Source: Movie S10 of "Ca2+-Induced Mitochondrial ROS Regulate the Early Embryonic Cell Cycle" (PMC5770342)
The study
The authors use a genetically encoded hydrogen peroxide sensor, HyPer, in eggs, oocytes and early embryos of the frog Xenopus laevis to study reactive oxygen species (ROS) in early development, their source, and whether they matter for the early cell divisions.

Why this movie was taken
To follow the HyPer signal in one egg in fine time detail. Sperm solution was added to an unfertilized egg expressing HyPer, with no inhibitor, and it was imaged every 30 s for 5 h, from the start of fertilization through the cleavage stage. Single panel. Colours show the HyPer ratio (signal at 500 nm divided by signal at 430 nm), unsmoothed; a higher ratio reports more hydrogen peroxide, although HyPer is also sensitive to pH. The colour bar printed in the frames runs from 1 (black, then blue) through green, yellow and red to 2 (white); the legend instead gives a display range of 1.2 to 1.6. No clock or scale bar is visible in the frames supplied.

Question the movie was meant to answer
How does the HyPer ratio behave over time, and across the egg, after sperm is added and during the hours that follow?

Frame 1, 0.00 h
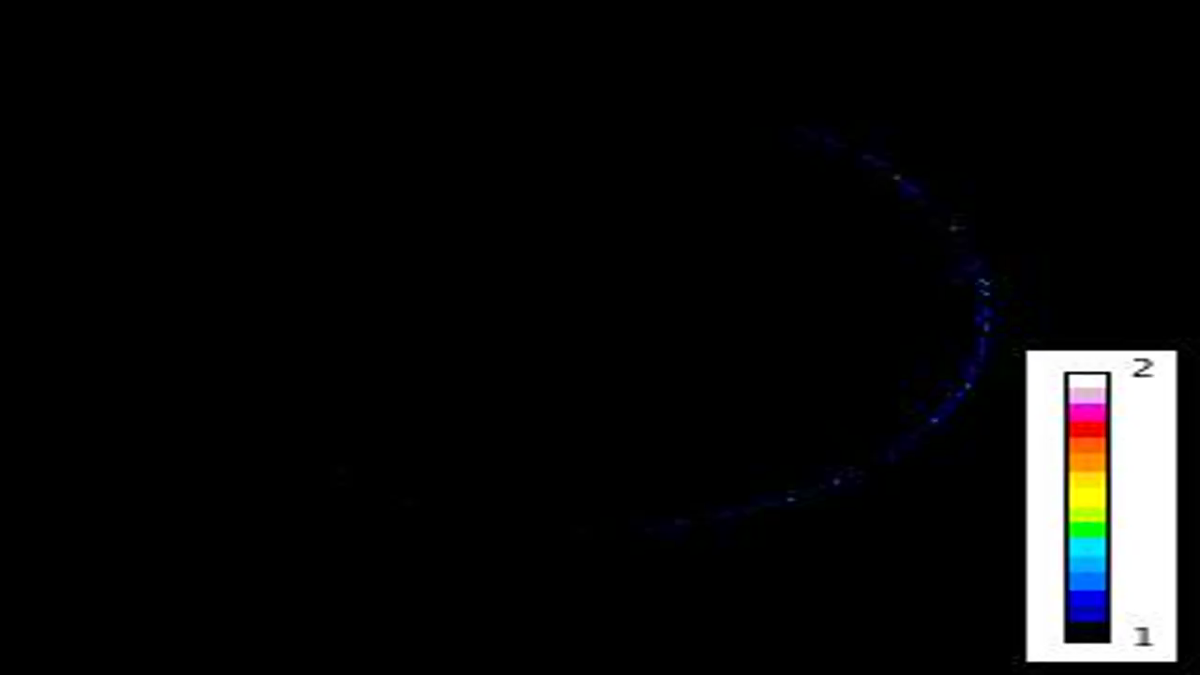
The system is a single unfertilized *Xenopus* egg, a cell over a millimetre across, waiting in metaphase of meiosis II with its mitochondria, yolk, calcium stores and cortical granules already in place. It expresses HyPer, a fluorescent protein fused to the bacterial peroxide-sensing domain OxyR. Peroxide oxidizes two cysteines in that domain and raises the 500/430 ratio, while cellular reductants reverse this, so the ratio reflects the balance between peroxide production and removal.

From other work, sperm entry triggers a calcium wave that crosses the egg within minutes, drives cortical granule release and ends the meiotic arrest. Cytoplasmic pH then rises, which could also lift the HyPer ratio. First cleavage follows at roughly 90 minutes, with later divisions about every half hour. Mitochondria and NADPH oxidases are both plausible peroxide sources. The experiment asks whether activation changes the egg's oxidative state, where, and whether that state varies through the divisions.

At this moment the egg is in a low-ratio state: its interior sits at the bottom of the scale, consistent with little HyPer oxidation and no visible response to sperm. Only a thin, broken arc along one margin reads slightly higher, and at a dim cell edge that is probably ratio noise rather than a cortical peroxide source.

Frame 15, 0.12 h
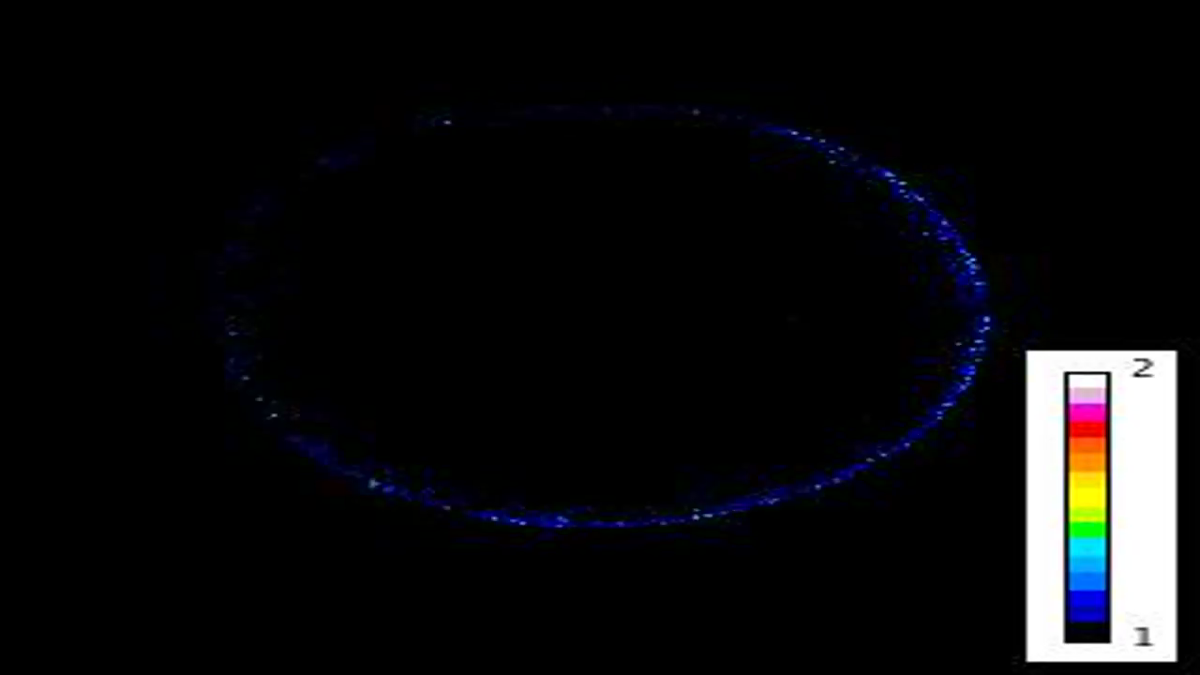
The egg may be starting to shift its redox state or pH, about six to seven minutes into the record. The HyPer ratio at the margin first falls below the display floor and stays there for several minutes. It then returns over the last minute and closes into a nearly complete ring, extending beyond the starting arc. The interior stays at the bottom of the scale.

The early dip could reflect the disturbance of adding sperm or an optical change. The late rise fits the expected timing of the calcium wave, which could stimulate mitochondria and so raise peroxide; the pH rise usually comes a little later, so it is a rival explanation. Neither calcium nor pH is measured here.

The ring's coordinated return makes random noise alone less likely than I suggested. Still, the margin may simply read higher and cross the display threshold first, so it does not show a cortical source. The ring is strongest where the first arc lay, so its unevenness is not good evidence of a wave spreading from sperm entry.

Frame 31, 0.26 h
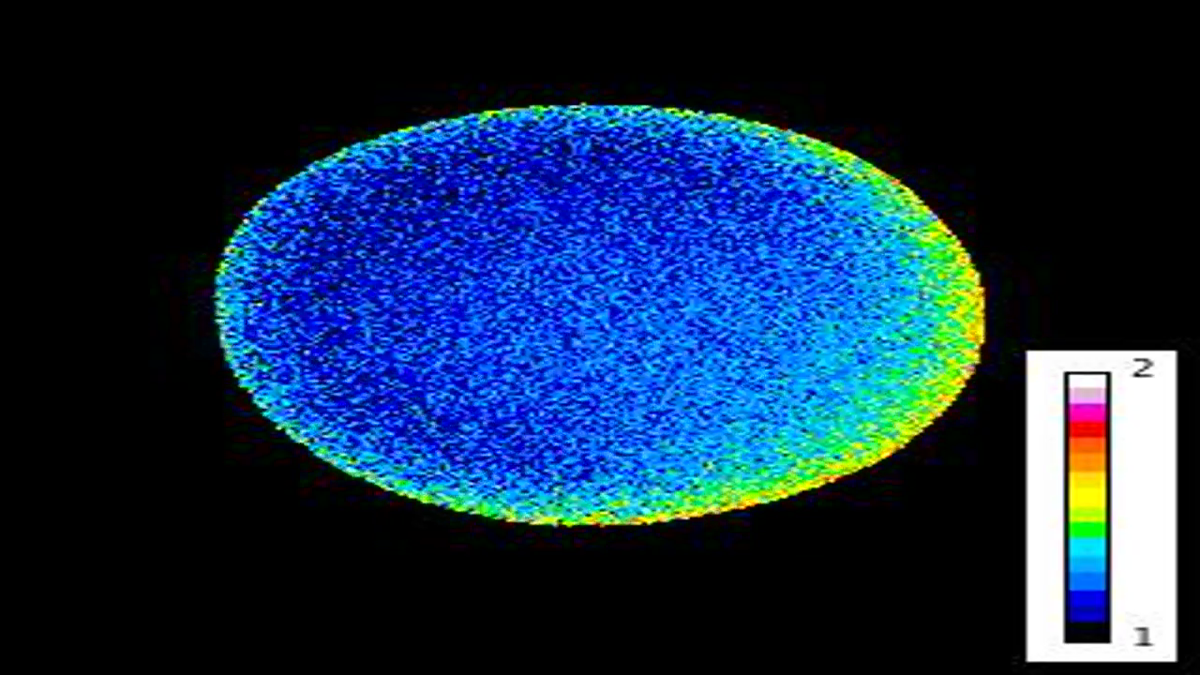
The egg is now making a sustained, cell-wide shift toward a higher HyPer ratio, so the earlier ring was the start of a real change. Over about eight minutes the interior climbs off the bottom of the scale to roughly 1.2, and one side of the margin reaches about 1.5 to 1.6. On that higher side the rise steepens after about 0.17 h and eases in the last minute or two; the centre climbs fairly evenly.

In *Xenopus* eggs calcium peaks within about 5 minutes and takes about 20 to return to rest (PMC4227238), so this rise probably overlaps the falling part of the transient. Calcium-stimulated mitochondria releasing more peroxide would fit, as would the slow cytoplasmic pH rise of activation; the ratio alone cannot separate them.

No distinct front crosses the egg. Nearly the whole cell makes its steep climb within the same few minutes, with the initially higher side only slightly earlier. A regional difference in peroxide, mitochondria or sensor is possible, as is uneven background at the curved edge.

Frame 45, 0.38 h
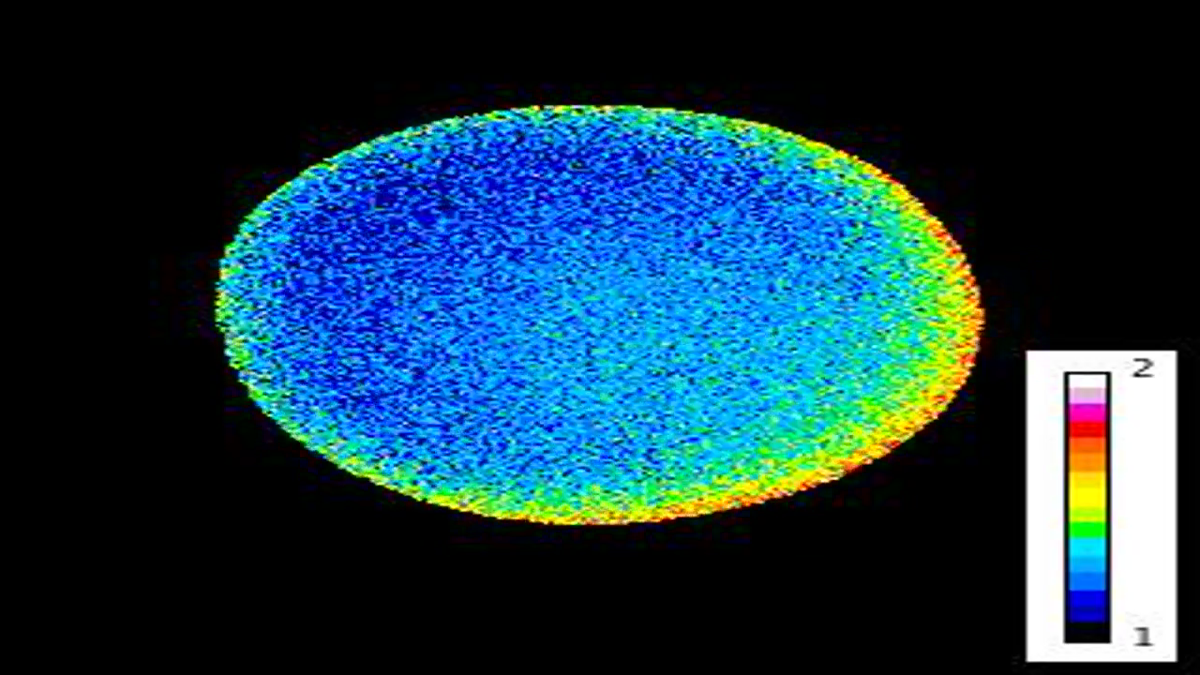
The egg is still moving toward a higher HyPer ratio but has not settled at a new steady state. Over about seven minutes the central cytoplasm rises from roughly 1.2 to between 1.2 and 1.3, and the highest part of the margin reaches about 1.6 to 1.7. The climb is gradual and more gentle than the earlier steep phase, and even the lowest-ratio side takes part.

If the signal is peroxide, production still slightly exceeds removal, well after a normal calcium wave should have passed. Mitochondria that stay more active after that wave could explain this. The long, slow course also fits the pH rise known from activated *Xenopus* eggs, which develops over tens of minutes, so the pH explanation remains strong.

The gradient keeps its orientation as the cell rises, which argues for a global change over a pre-existing difference, biological or optical, rather than a spreading source. No furrow is visible, as expected this long before first cleavage.

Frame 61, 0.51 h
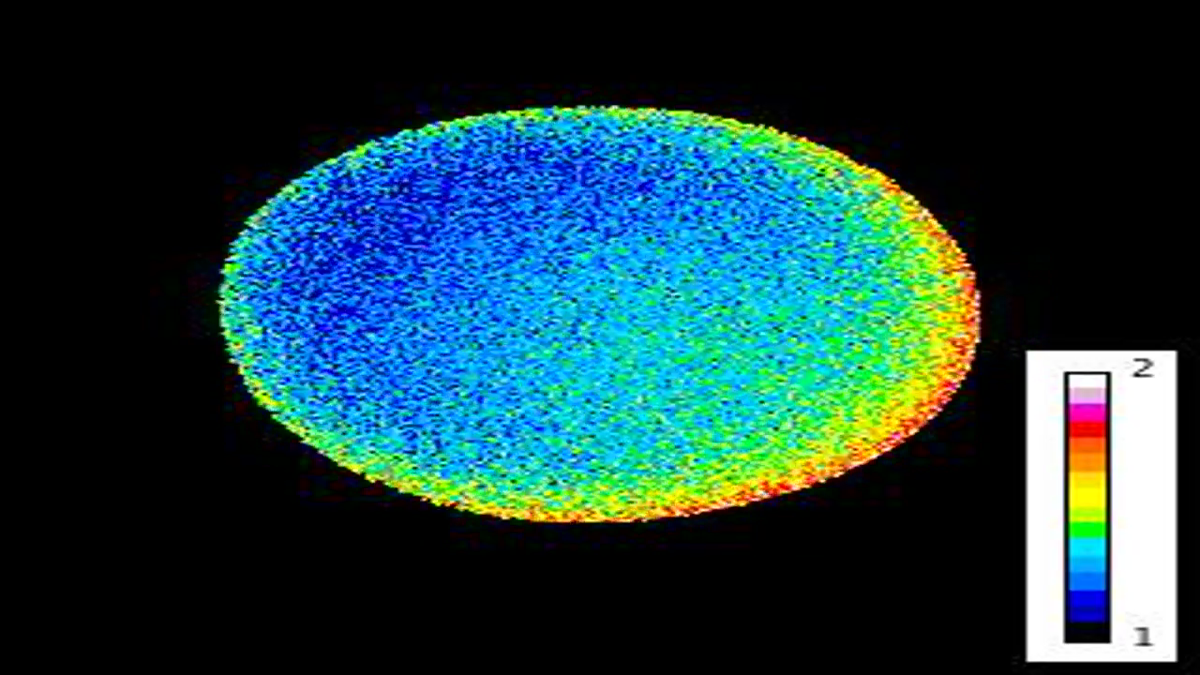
The egg's climb toward a higher HyPer ratio is levelling off, about half an hour into the record. The central cytoplasm edges up from about 1.27 to 1.31 by 0.48 h and then holds for the last couple of minutes; the high-ratio margin reaches about 1.7, and cytoplasm beside it is flat from about 0.46 h. The lowest-ratio region rises only slightly, so the difference across the cell is kept or a little widened. Intermediate values reach further into the cell, but a uniform rise on a slope would produce the same inward shift, so this need not be peroxide diffusing from the margin.

If the signal is peroxide, production and removal are now close to balance at a raised level, as sustained mitochondrial output would allow. A pH rise approaching completion would look similar, so the flattening does not distinguish them. In other *Xenopus* eggs, meiosis is finished or nearly so by now, and the first interphase begins, with pronuclei forming and the sperm aster growing. None of that is resolved here.

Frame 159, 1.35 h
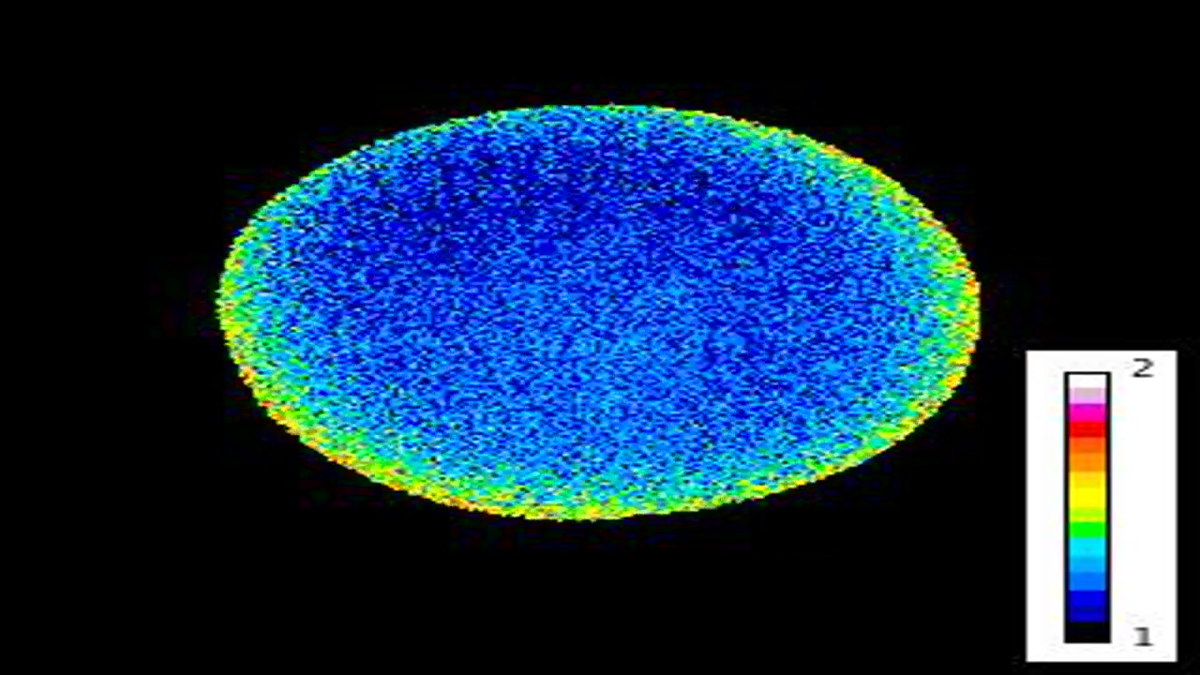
The egg's HyPer ratio passes its maximum, then falls back part of the way toward the starting level. The central cytoplasm holds near 1.31 until about 0.57 h and is about 1.27 by 0.84 h. It stays fairly steady, with a slight bump near 1.04 h that is clearer at the margin, then falls to about 1.20 by 1.35 h, undoing roughly a third of the first rise. The formerly high margin drops from about 1.7 to roughly 1.5.

Peroxide removal now probably exceeds production, perhaps as mitochondrial output falls. In other *Xenopus* eggs the activation pH rise largely persists with small cell-cycle shifts, so a decline this large weakens sustained alkalinization as the sole cause, though pH is unmeasured. The later fall comes when mitotic entry would be expected, but no furrow is visible and one decline cannot establish a cell-cycle rhythm.

The opposite margin has meanwhile risen by nearly 0.1, leaving a more even ring, so the gradient is not simply a fixed difference. Cytoplasmic rearrangement, whole-egg rotation or local redox change could explain this; an optical edge contribution also remains possible.

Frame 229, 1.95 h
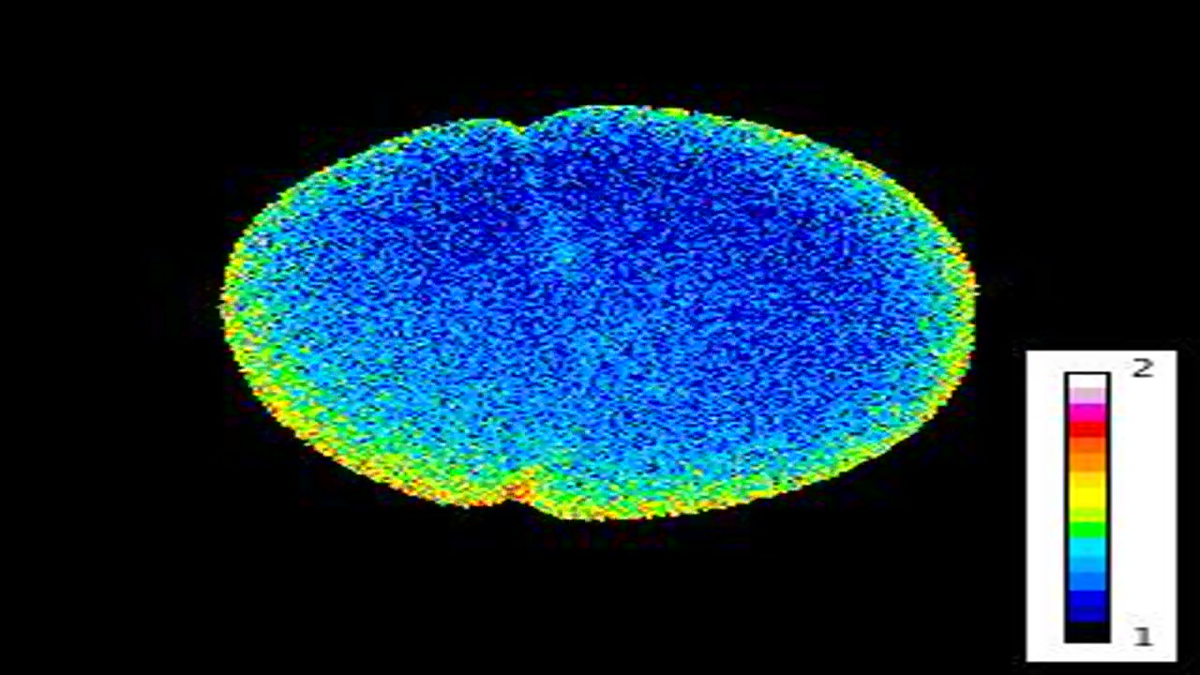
The egg is dividing in two, and its HyPer ratio makes a transient pulse around first cleavage. The central cytoplasm rises from about 1.20 near 1.34 h to about 1.31 near 1.58 h, then falls to 1.20 again by about 1.91 h. The first marginal notch appears at about 1.40 h, as the rise begins, and the opposite one a few minutes later. A furrow completed on this face cannot cause the rise, but *Xenopus* cleavage normally starts at the animal pole, so an earlier furrow on a hidden side remains possible. Cell-cycle control is more plausible than it seemed at the last decline, though one pulse is not yet a rhythm. Cyclic mitochondrial peroxide output could drive it. The small pH cycles known from *Xenopus* eggs could contribute, but probably not all of it.

The furrow probably ingresses by actomyosin contraction and inserts new membrane. It advances inward from both margins, nearly meeting in mid-embryo by 1.85 h, which suggests a vegetal view. One notch reaches about 1.7 to 1.8, and the division line reads about 0.06 above the cytoplasm on either side after the cytoplasm falls. Local peroxide is possible, but thin, less pigmented new surface could also bias the ratio.

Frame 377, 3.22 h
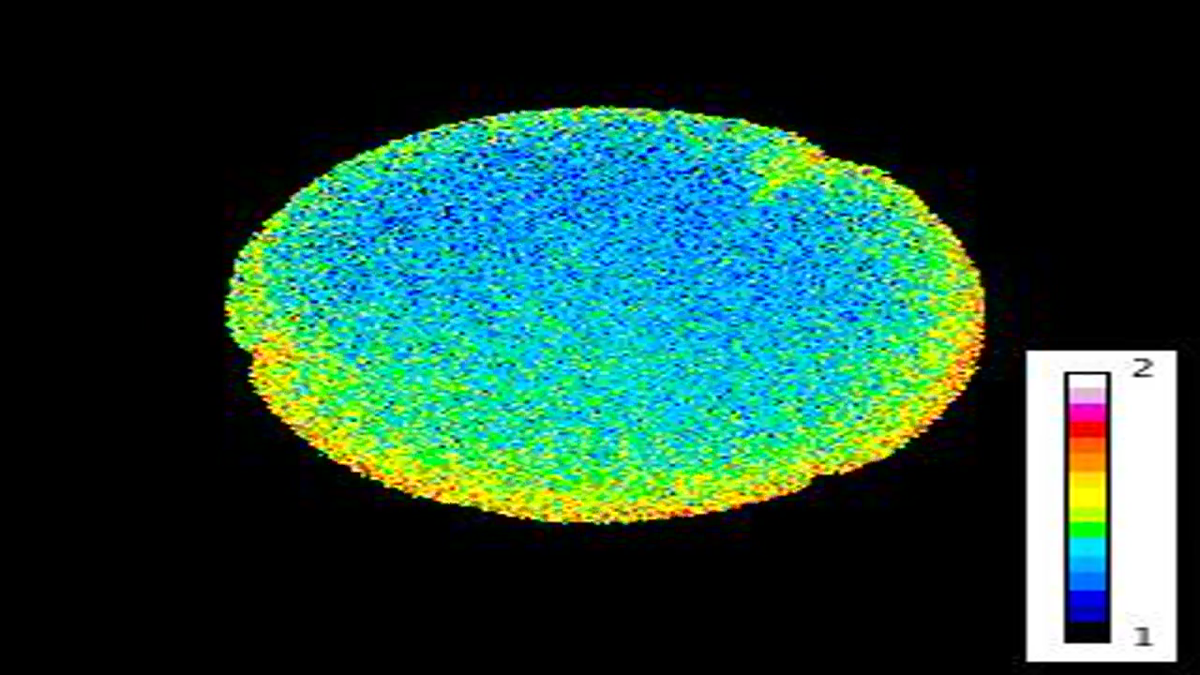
The embryo's HyPer ratio now oscillates with a period of about 32 minutes, close to its cleavage interval. The central cytoplasm peaks near 2.12, 2.66 and 3.18 h, with troughs near 2.41 and 2.89 h, so the pulse at first cleavage was part of a rhythm. The last trough is about 1.24 and the last peak about 1.34, both higher than one cycle before. A cell-cycle clock, presumably Cdk1 activity, could be modulating mitochondrial peroxide output or its removal; the small pH cycles known in *Xenopus* remain a partial rival.

A second furrow, roughly at right angles to the first, notches one margin near 1.97 h and reaches mid-embryo by about 2.35 h. Further notches appear near 2.5 and 3.0 h. Each comes soon after the centre begins to recover, so the rises accompany furrowing. Notches and furrow lines read locally higher, which could reflect peroxide or new surface membrane.

One margin leads the centre by about 6 minutes. It bottoms near 2.83 h and is rising by 2.89 h, when the opposite interior is only at its low point; that interior stays low until about 3.03 h. A fixed optical slope would not shift timing, so blastomeres or regions may be cycling slightly out of phase, perhaps along a mitotic wave.

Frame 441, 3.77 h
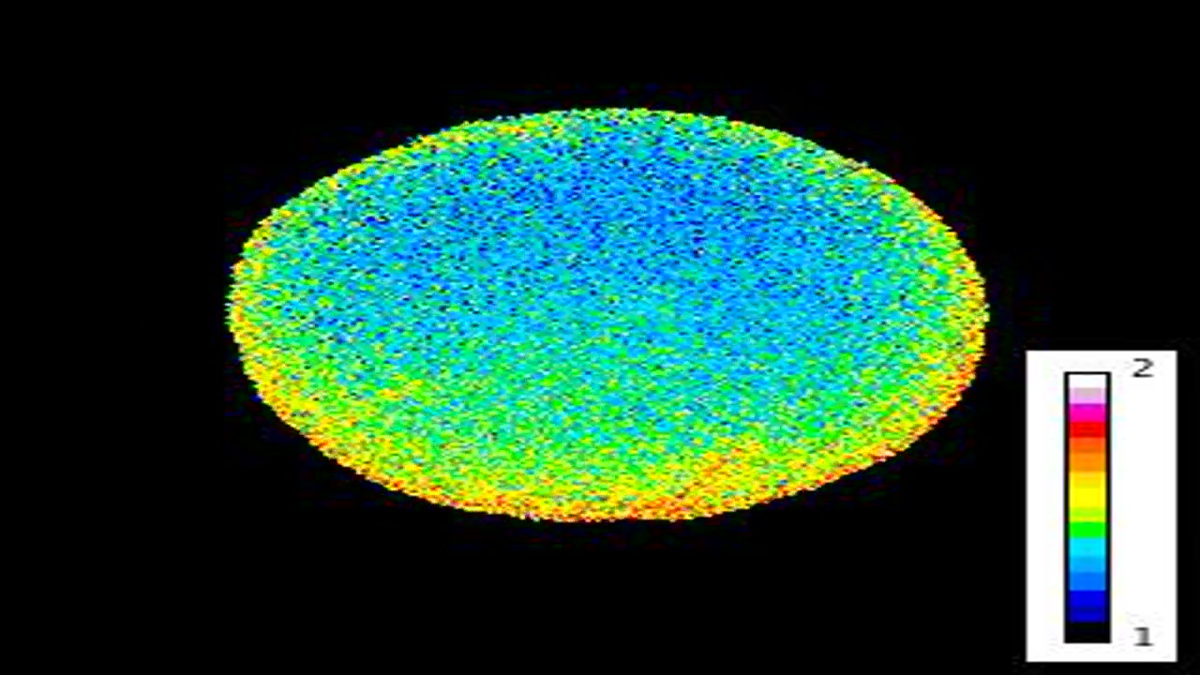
The embryo completes another HyPer cycle at about the same half-hour pace. The central cytoplasm falls to about 1.28 near 3.40 h, recovers to about 1.37 by 3.70 h, then begins to slip back. The repeat strengthens the case for a redox rhythm, presumably cell-cycle-driven, in mitochondrial peroxide output or its removal. Both trough and peak sit slightly above those of the previous cycle, so the rhythm rides on a slow upward drift, from peroxide balance, pH or gradual sensor change. Small pH cycles remain a possible contributor.

The regions are again out of phase. One margin is rising by 3.49 h, peaks near 1.7 at about 3.59 h and is clearly falling by 3.77 h, while the opposite interior stays near 1.21 until about 3.5 h and peaks about 3.7 h. Peroxide diffusing from the leading side is an unlikely cause, since it is scavenged quickly and this distance is large. Mitotic waves in *Xenopus* egg extract travel at about 60 µm per minute (PMC11237086), which would probably need more than the 7 to 8 minutes seen to cross this much of an egg. Locally generated cycles set by blastomere differences, or a wave with several starting points, may fit better than one slow wave.

The older notches smooth out by 3.67 h, probably as the blastomeres relax and press together. A faint higher-ratio streak at 3.77 h may be a new furrow.

